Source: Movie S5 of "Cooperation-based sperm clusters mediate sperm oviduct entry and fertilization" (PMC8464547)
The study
The authors ask how mouse sperm behave in the female reproductive tract after mating, and whether sperm number, group behaviour and tail beating matter for passing the utero-tubal junction, the narrow tube between uterus and oviduct. They compare wild-type sperm with sperm from Tex101 knockout males, which have normal count, motility and morphology, using 3D imaging of cleared tracts and videos of live sperm.

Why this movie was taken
It is the wild-type half of a pair; the other shows Tex101 null sperm. Sperm were released from the uteri of mated females 1.5 h after coitus and filmed live ex vivo, apparently in the viscoelastic medium used for the swimming analysis. The paper says the movie shows sperm around cell debris; the grainy mass near the centre is probably that debris. Single panel, greyscale transmitted light, no fluorescent marker visible. No labels, clock or scale bar; frame interval and magnification are not given. The genotype is inferred from file order and text.

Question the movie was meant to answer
How do wild-type sperm arrange themselves and move their tails around cell debris, compared with sperm elsewhere in the field?

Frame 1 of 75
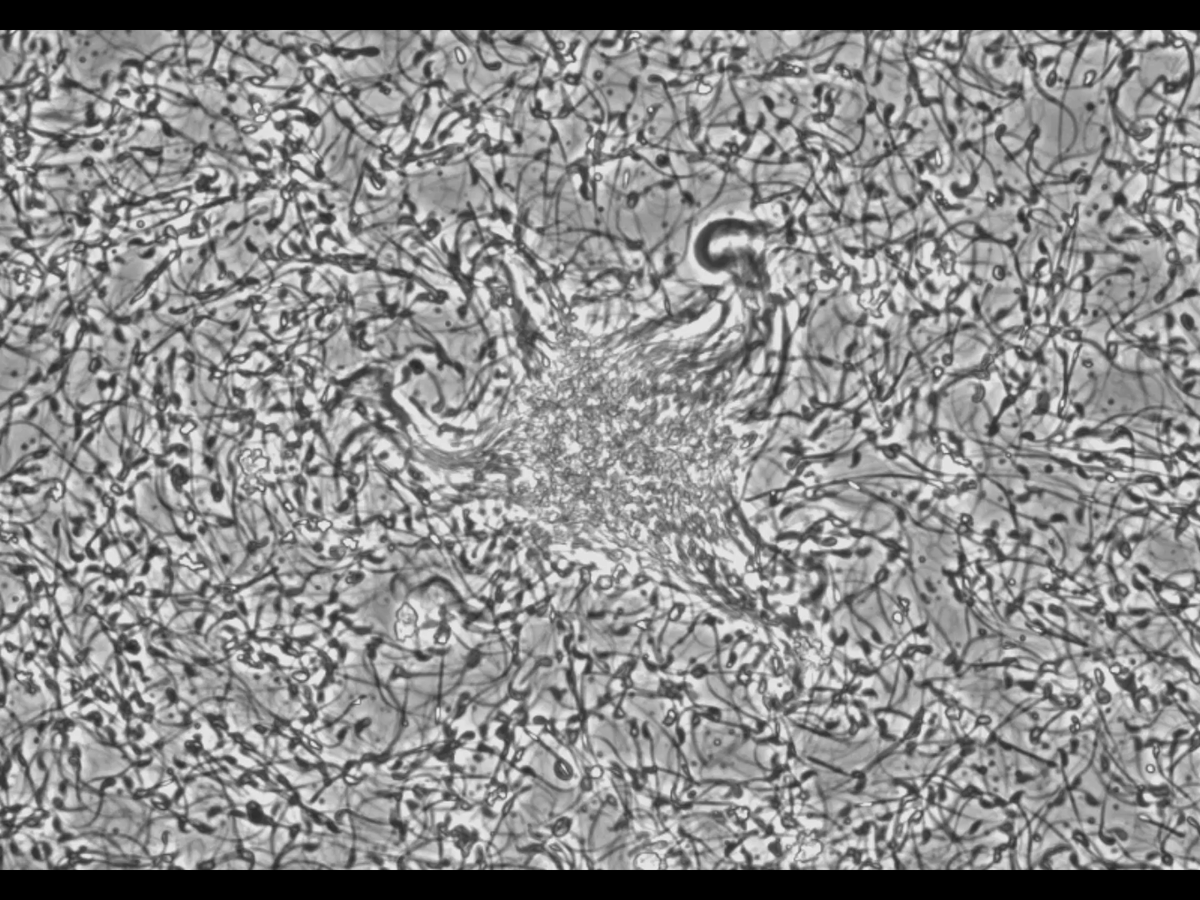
These are wild-type mouse sperm, presumably, recovered from the uterus 1.5 h after mating and still crowded together. Each cell has a hooked head carrying the DNA and acrosome, a mitochondria-rich midpiece, and a long flagellum in which dynein motors slide microtubule doublets against each other to bend the tail and push the cell forward. In a viscoelastic fluid, and close to neighbours or surfaces, flagella can also couple mechanically, so that sperm align and beat together. The experiment asks whether debris promotes such grouping, which might matter for passing the utero-tubal junction.

Across most of the field, the sperm show little shared orientation: heads are scattered and tails cross at many angles, with only short local bundles. Around the grainy mass, probably uterine or seminal cell debris, the order is greater. Fibres that look like flagella run side by side in thick, curved strands from its corners, and one strand ends in a tightly bent, dense hook, probably many sperm packed together. Whether the heads are anchored in the mass, or the strands include stretched debris or mucus, cannot be resolved here. A single frame shows alignment but not beating, so synchrony remains to be tested.

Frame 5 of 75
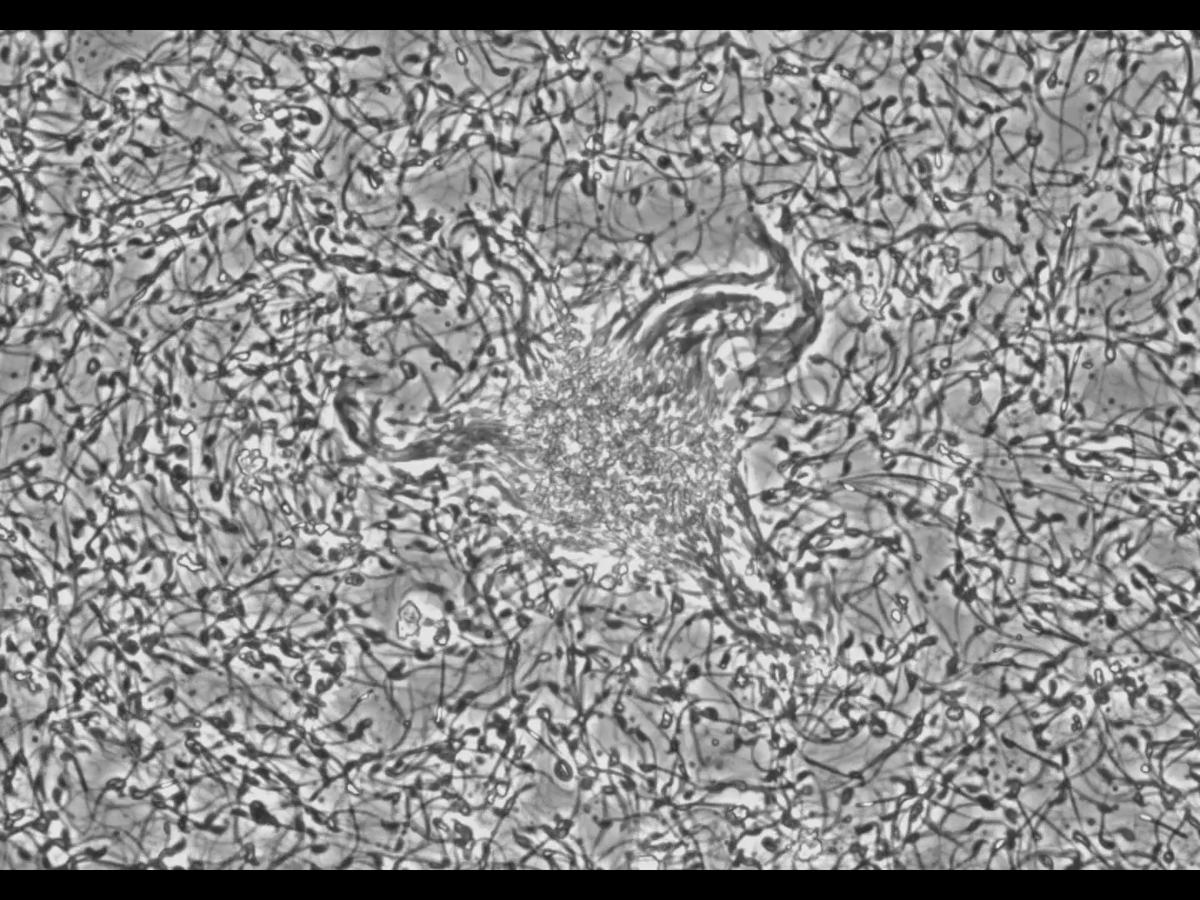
The sperm around the debris are beating as bundles. In the upper-right strand, the tight hook unrolls progressively and is open by frame 5, while the fibres nearer the mass arch together into a new, broad bend. The left strand straightens beside the mass as its curve shifts outward. Neighbouring flagella keep side by side through these changes, so their bends are at least locally in phase; the hook was a transient bend, not a fixed structure.

Bends moving away from the mass fit flagellar waves, which run from head to tail tip, and suggest that the heads sit in or at the mass with tails outward. Dynein in each axoneme probably powers the bending, while close contact, viscoelastic fluid or sticky debris couples the tails. Passive mucus strands alone now seem unlikely. The mass itself barely moves, and the strands do not share one phase. Elsewhere, tails change shape without comparable large bundles, and many heads stay nearly in place.

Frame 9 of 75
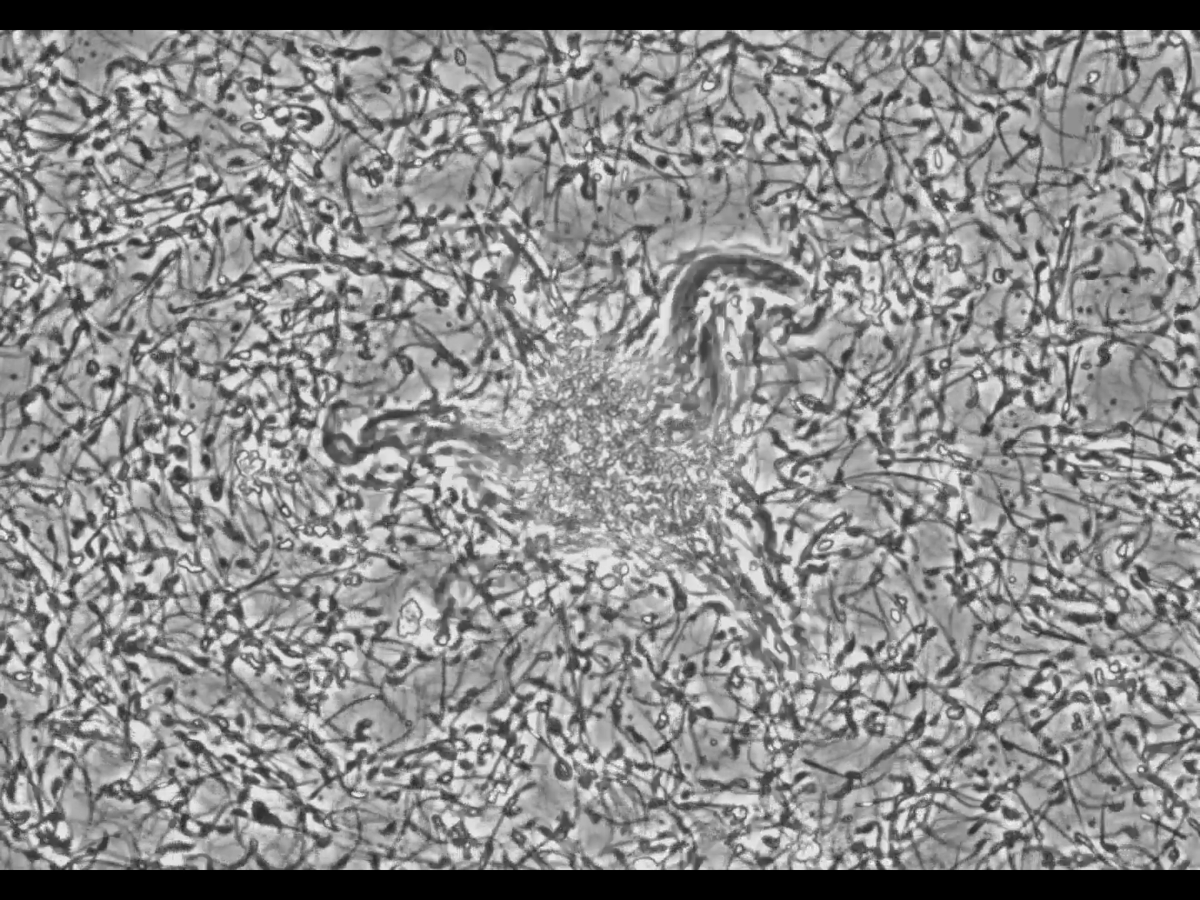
The bundled sperm carry their shared beat into its next phase. In the upper-right bundle, the outer bend runs off toward the free ends and is almost gone by frame 9, while the arch behind it steepens. Strands that were separate at frame 5 draw together into one dense, broadly arched band standing up from the debris, with further fibres running alongside from the mass. Many flagella must therefore be near the same phase, probably because dynein-driven bending in each tail is coordinated by close contact and the surrounding fluid. This arch is still broader and nearer the mass than the tight terminal hook of frame 1, so the beat has not yet come full circle.

The left bundle keeps its own timing: its outer curl sharpens into a hook, then its fibres partly spread apart, so coupling is strong within bundles but weak between them. The lower-right strands change less, and the debris stays almost still, consistent with an anchor for sperm heads. Outside it, tails still show no comparable large-scale coordination.

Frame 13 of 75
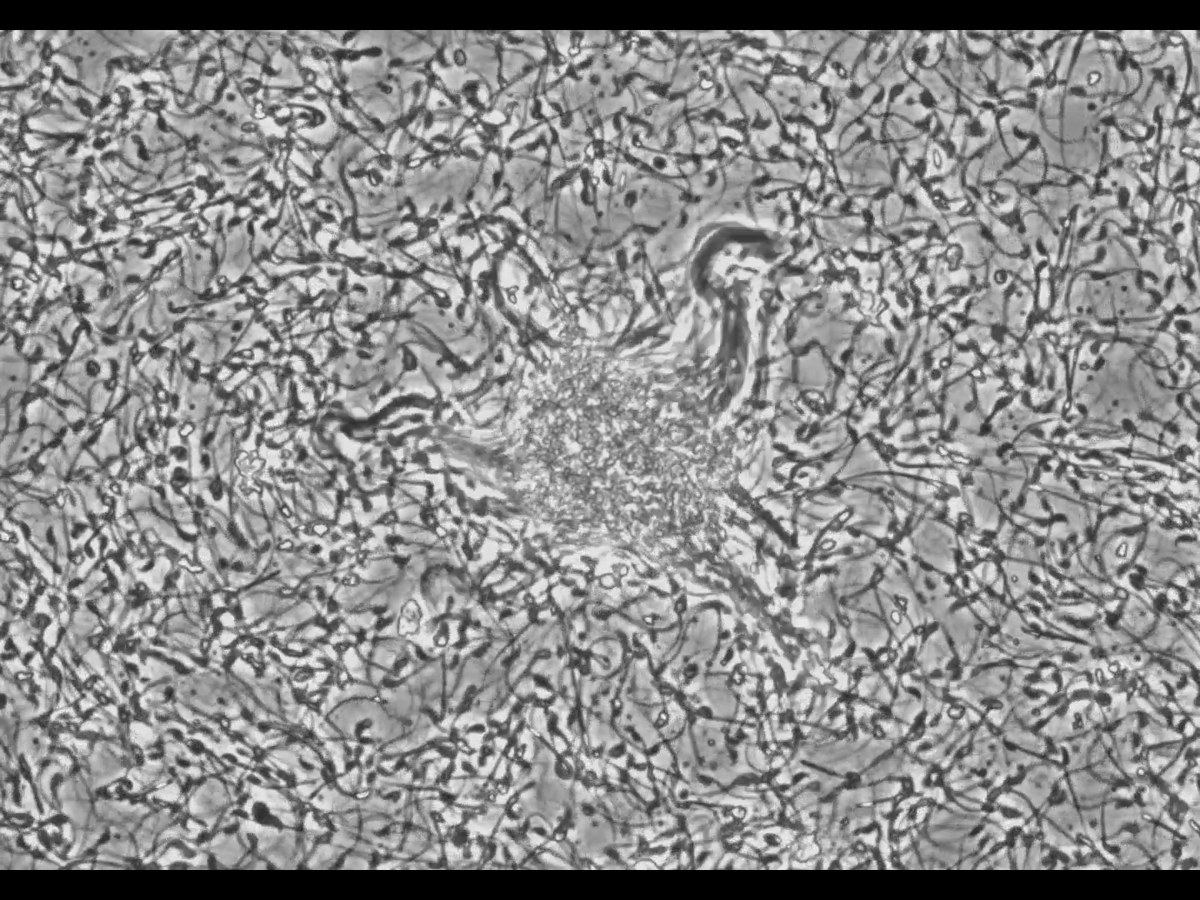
The sperm bundles pass their bends outward along the tails, as expected if dynein-driven waves start near heads held at the debris. In the upper-right bundle, the broad arch of frame 9 moves away from the mass and tightens into a compact hook by frame 13. Behind it, the bundle straightens and the looser inner flagella gather into a dense, parallel strand reaching back to the mass. That narrowing suggests neighbouring tails are pressed together and share one wave, though adhesion could also hold them.

The tightening hook is approaching the shape seen at frame 1, the first sign that the beat may repeat. Frames 11 and 12 look duplicated, so frame counts give only rough timing.

The left bundle loses its outer hook, flattens, then forms a shallow S-shaped wave, still out of step with the upper-right one. The debris stays in place, and most sperm elsewhere shift little and remain disordered.

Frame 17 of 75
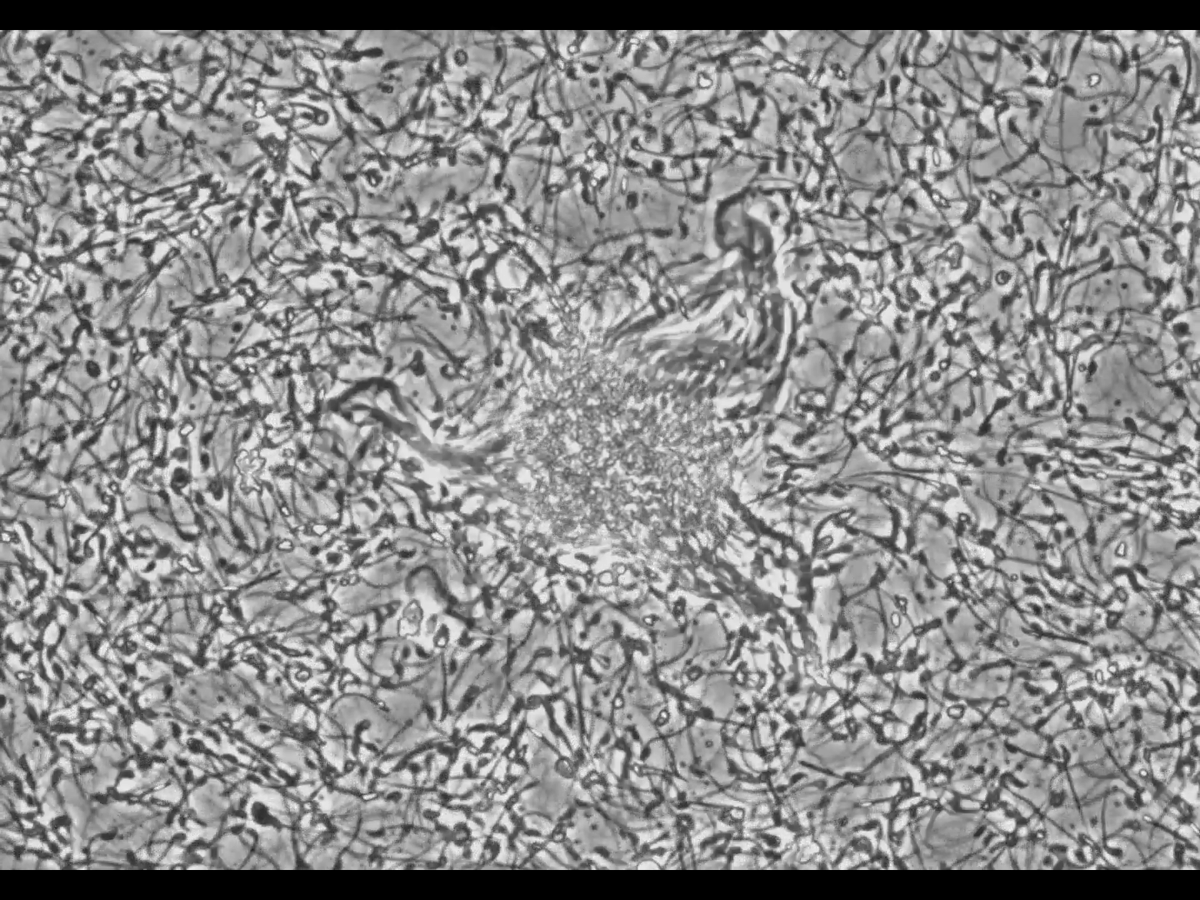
The upper-right sperm bundle starts the opposite half of its beat. The hook from frame 13 keeps moving toward the free ends, tightening and thinning, while the flagella behind it swing sideways and curve the other way. By frame 17 they leave the debris nearly parallel to its upper edge, then turn sharply outward. Two opposite bends in one bundle, the newer nearer the mass, are what alternating dynein activity on the two sides of each axoneme would produce. A strand merely dragged by neighbouring sperm would be less likely to renew bends at its base.

The tails also fan apart as the new bend forms, so they are not permanently glued along their length; small phase differences or unequal attachment points probably separate them.

In the left bundle, the S-shaped wave moves outward and ends as a hook, while its inner fibres gather into a strand continuous with the mass. The lower-right strands now bend modestly at their outer end. The debris holds its place, and the surrounding sperm remain disordered.

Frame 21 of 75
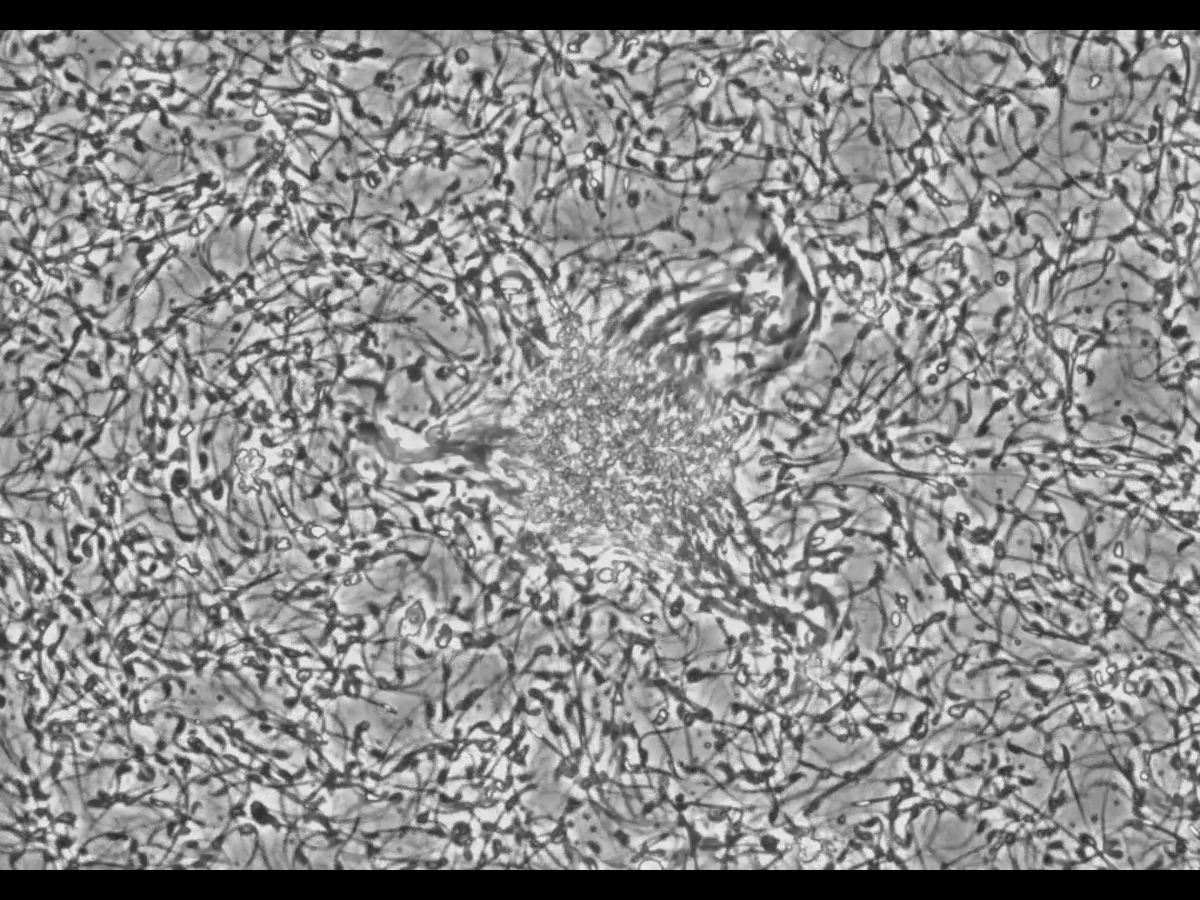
The upper-right sperm bundle carries its new bend outward while its base begins the return swing. The terminal hook opens first and the tail ends straighten away from the debris. The sharp turn then shifts outward and rounds into a crescent, as the inner flagella lift off the mass's upper edge and gather into a dense arch. Renewed bending near the mass again fits active dynein-driven beating close to held heads. The crescent's lower end curves back toward the right side of the mass, so some of its tails may be rooted there; the opposite bends at frame 17 need not all belong to one set of flagella.

The left bundle loses its hook as its inner part swings level, leaving a short upturned end. The lower-right flagella, previously the least active, separate into wavy strands and curl at their outer end. All three groups therefore bend, but with different timing, probably because mechanical coupling is local. The debris stays put, and sperm elsewhere remain disordered.

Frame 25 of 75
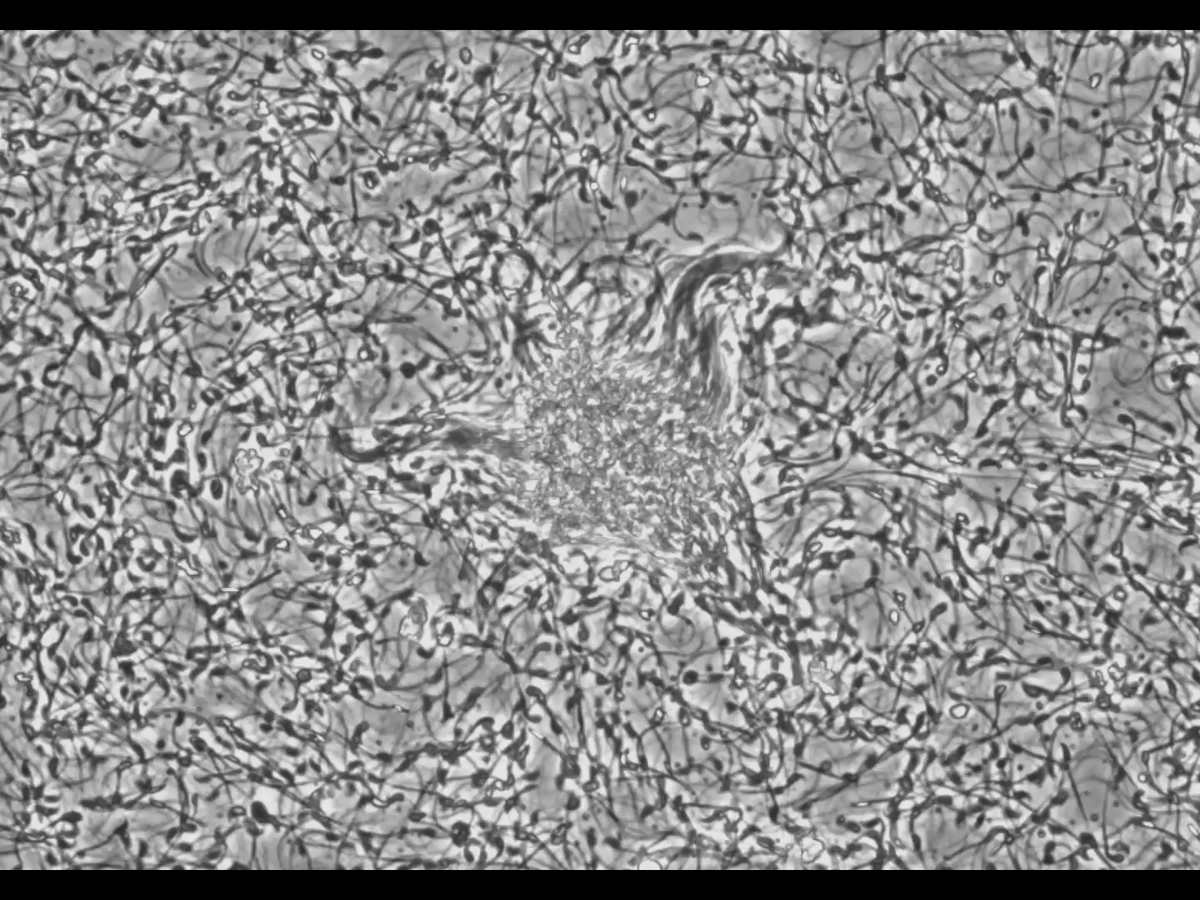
The upper-right sperm bundle completes its return swing. Flagella that lay along the mass's upper edge lift and stand nearly upright from its corner, their outer parts turning sharply away. The older crescent slides outward, shrinks and breaks up near the free ends, while the arch behind it tightens and darkens as tails pack together. Because the crescent's lower end leaves the mass as the arch meets its upper part, it now looks more like the outer part of the same wave than tails rooted on the right side, as I suggested at frame 21.

This steep arch resembles frame 9, so a full beat may take roughly 16 frames, consistent with a repeating, dynein-driven cycle.

The left bundle passes its bend outward into an upturned end. The lower-right flagella lose their outer curl and swing toward a steeper angle, rippling side by side but more loosely packed, probably because their coupling is weaker. The debris and disordered surroundings are little changed.

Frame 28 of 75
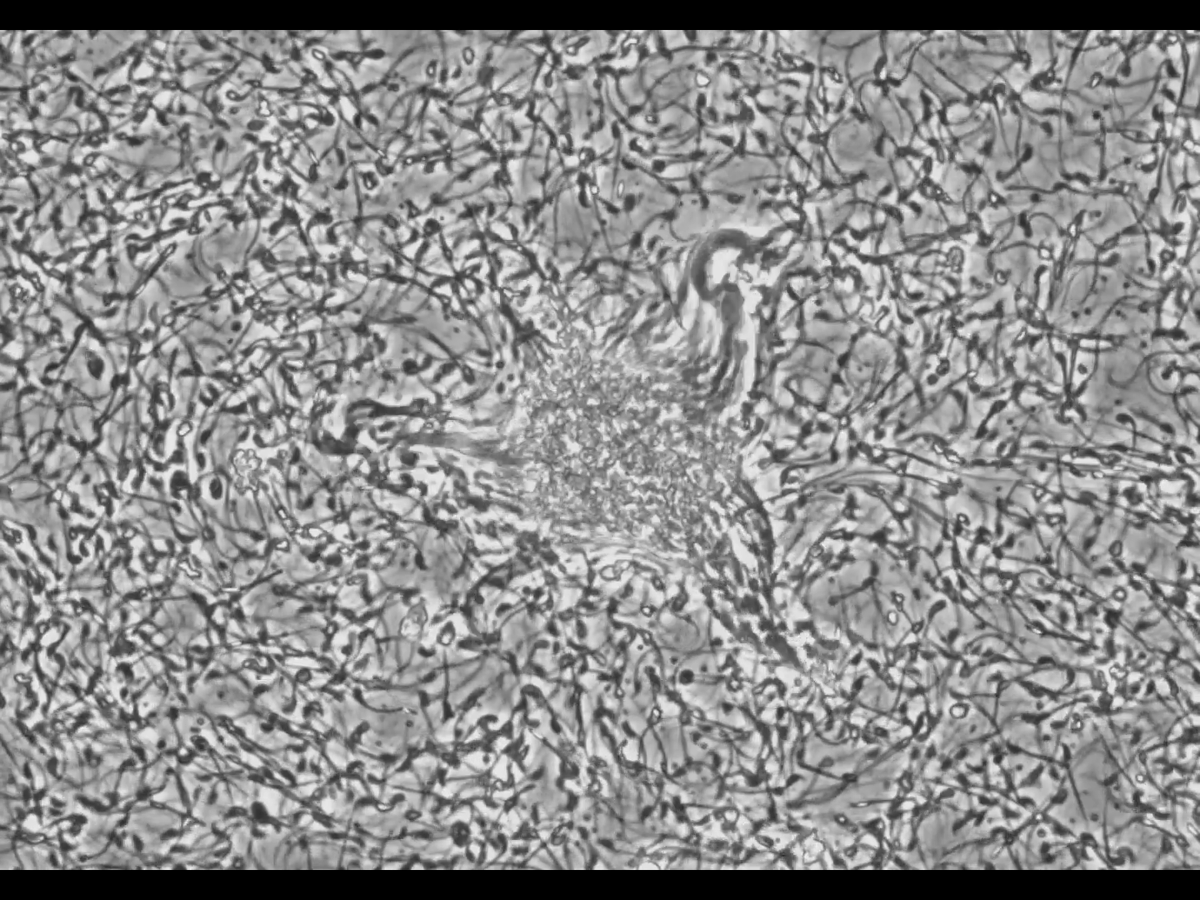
The upper-right sperm bundle drives its wave outward and tightens it into a compact hook. The arch of frame 25 curls over at its outer end, while the flagella nearer the debris stay upright and gather into a dense strand. By frame 28 that strand turns back beneath the hook, giving the bundle an S shape. The new opposite bend nearer the mass fits alternating dynein activity following the first wave. The hook and straightened base resemble frame 13, about 15 frames earlier, a second match supporting the rough period suggested at frame 25.

The left bundle folds its outer part more sharply and splits into two strands, only the lower one plainly reaching the mass; its tails probably differ in phase or attachment point. The lower-right flagella gather into denser strands along the mass's edge, so the loose packing I noted at frame 25 varies with the beat rather than being fixed. Sperm away from the debris still form no comparable bundles.

